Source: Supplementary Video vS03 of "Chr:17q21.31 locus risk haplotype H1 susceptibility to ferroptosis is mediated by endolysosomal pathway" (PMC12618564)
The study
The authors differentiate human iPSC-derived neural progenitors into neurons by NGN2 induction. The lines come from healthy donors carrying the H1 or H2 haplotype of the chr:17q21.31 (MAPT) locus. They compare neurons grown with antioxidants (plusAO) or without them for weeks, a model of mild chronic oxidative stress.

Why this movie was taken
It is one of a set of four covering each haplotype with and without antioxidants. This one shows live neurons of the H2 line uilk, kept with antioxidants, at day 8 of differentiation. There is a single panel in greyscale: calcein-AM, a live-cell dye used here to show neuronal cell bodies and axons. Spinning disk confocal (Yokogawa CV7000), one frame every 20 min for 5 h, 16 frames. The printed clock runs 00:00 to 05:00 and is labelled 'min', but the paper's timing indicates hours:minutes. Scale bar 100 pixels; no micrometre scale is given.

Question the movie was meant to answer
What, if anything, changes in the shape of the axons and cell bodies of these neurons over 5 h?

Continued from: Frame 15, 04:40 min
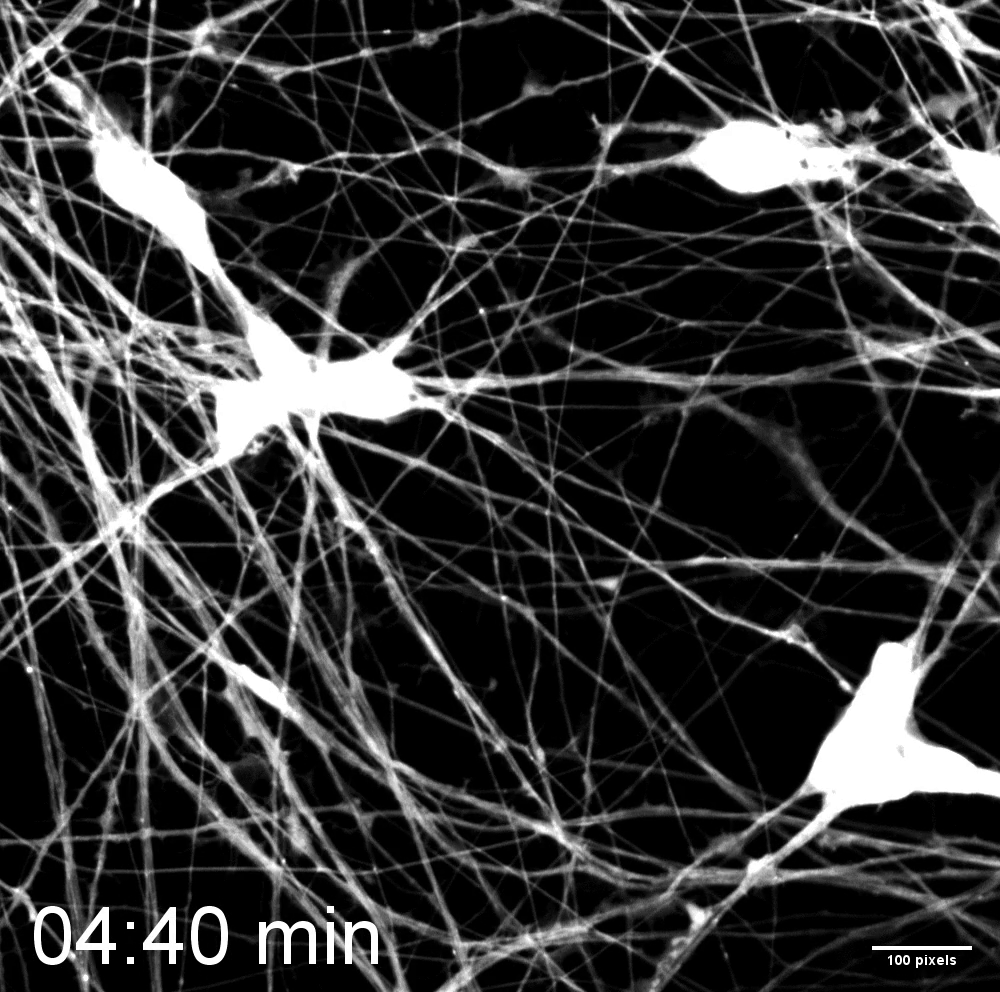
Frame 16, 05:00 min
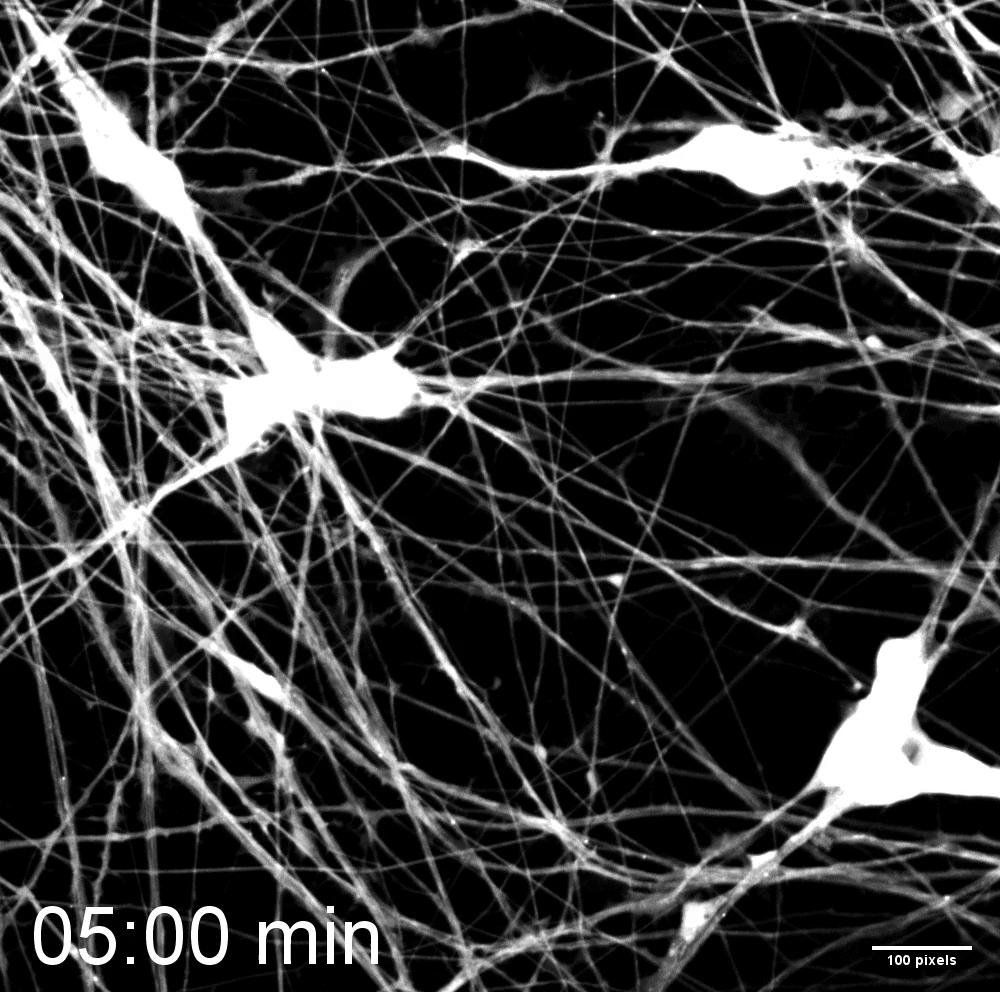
The neurons again shift cytoplasm along neurites that stay attached. The elongated soma moves up its far process by nearly half a scale bar, away from the rounded soma, and the neck between them lengthens and slims but stays continuous. The rounded soma barely moves, so this is more than field drift. Nucleus-led sliding or cortical contraction could drive it, but calcein cannot separate them.

The large soma's horizontal process, thin at 04:40, is now thick and smooth out to a distant swelling. Such rapid refilling argues against the emptied diagonal link having damaged the cell. Under the upper pair, the frayed, growth cone-like expansion now reaches about one scale bar farther along its neurite, with a bright knob near where it stood at 04:40, as expected of a travelling growth cone or actin wave leaving a varicosity; with one frame per 20 min I cannot prove they are the same structure. In the lower group, the closed window reopens slightly while the lobe lengthens, so that compaction was also reversible. Below it, two neurite swellings enlarge; their fate is unknown. The spindle swelling creeps on up its neurite.

Over 5 h, then, these antioxidant-supported H2 neurons repeatedly reshape somata and neurites, with local swellings but no widespread axon fragmentation or obvious dye loss. Comparison with the other conditions is needed to attribute this to haplotype or antioxidants.

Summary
These NGN2-induced neurons join their cell bodies through neurites that anchor and probably pull on them. Cortical actomyosin, adhesion and cytoplasmic flow could set the shape of each soma, while microtubules support the shafts; calcein shows the cytoplasm but none of these components.

The elongated soma shortened by 01:20, stretched toward the rounded soma by 04:00, then recoiled and moved along its far process by 05:00. The rounded soma lost its dome by 02:20, and its cluster gained a lobe on the opposite side by 03:40. In the upper pair, the partner's lobe sank, returned at 02:20 and withdrew by 02:40, and the large soma moved away, leaving a frayed bridge that persisted to the end. Its process filled a diagonal neurite at 04:00 and was horizontal again by 04:40, while a thin shaft stayed along the diagonal. The lower group opened a gap by 01:20, rejoined around a window at 02:40, closed it by 04:00 and partly reopened it by 05:00.

The spindle swelling made clear net progress up its neurite. Most shafts stayed continuous and the somata stayed bright, although saturation would hide partial dye loss.

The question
The cell bodies visibly changed length, outline and spacing, often reversibly, as the 00:00, 02:40, 04:00 and 05:00 frames show. Neurites thickened, thinned and shifted position, and local swellings appeared, moved or resolved. A few large ones enlarged or emerged late, but I saw no widespread beading or fragmentation.

The movie answers the question clearly for soma outlines and only partly for axons. Calcein cannot distinguish axons from dendrites, fine processes overlap, and saturation hides detail inside the somata. The companion movies of H2 neurons without antioxidants and H1 neurons with them also show bright neurite swellings, and more accumulate in the unprotected H2 field. With one field per condition and brightness that is not comparable between movies, this cannot attribute any change to haplotype or antioxidants.

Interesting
The spindle swelling advanced by slightly more than one scale-bar length, well beyond field drift. It hardly moved until 01:20, jumped mainly between 01:40 and 02:00, paused until about 03:00, then crept on to the end. Migrating neurons elsewhere move in such start-and-stop steps (PMC11790904), so it could be a small migrating cell, or a slow cytoplasmic bulge. I am confident of the movement, but not of its identity. A live nuclear dye with mitochondrial and membrane markers would distinguish these.

The somata repeatedly exchanged shape with their attached processes, most clearly in the lower group and the elongated soma. This could be cytoplasmic flow or nucleus-led sliding under tension. The reversals are clear; the mechanism is a guess. Nuclear tracking, laser cutting of neurites and mild myosin II inhibition would test it.

Veil-like expansions spread and withdrew along several neurites, and a frayed one advanced about a scale bar in the last 20 min. In young hippocampal neurons, growth cone-like actin waves travel along neurites (PMC5741660), and these may be similar. A live actin marker with a frame every minute would tell.

The large soma's frayed bridge survived for more than two hours without obvious dye loss. It may be a stable set of retraction strands, or limited local damage; I moderately favour strands. A membrane marker, z-stacks and a membrane-impermeant dye could tell them apart, followed by longer imaging.

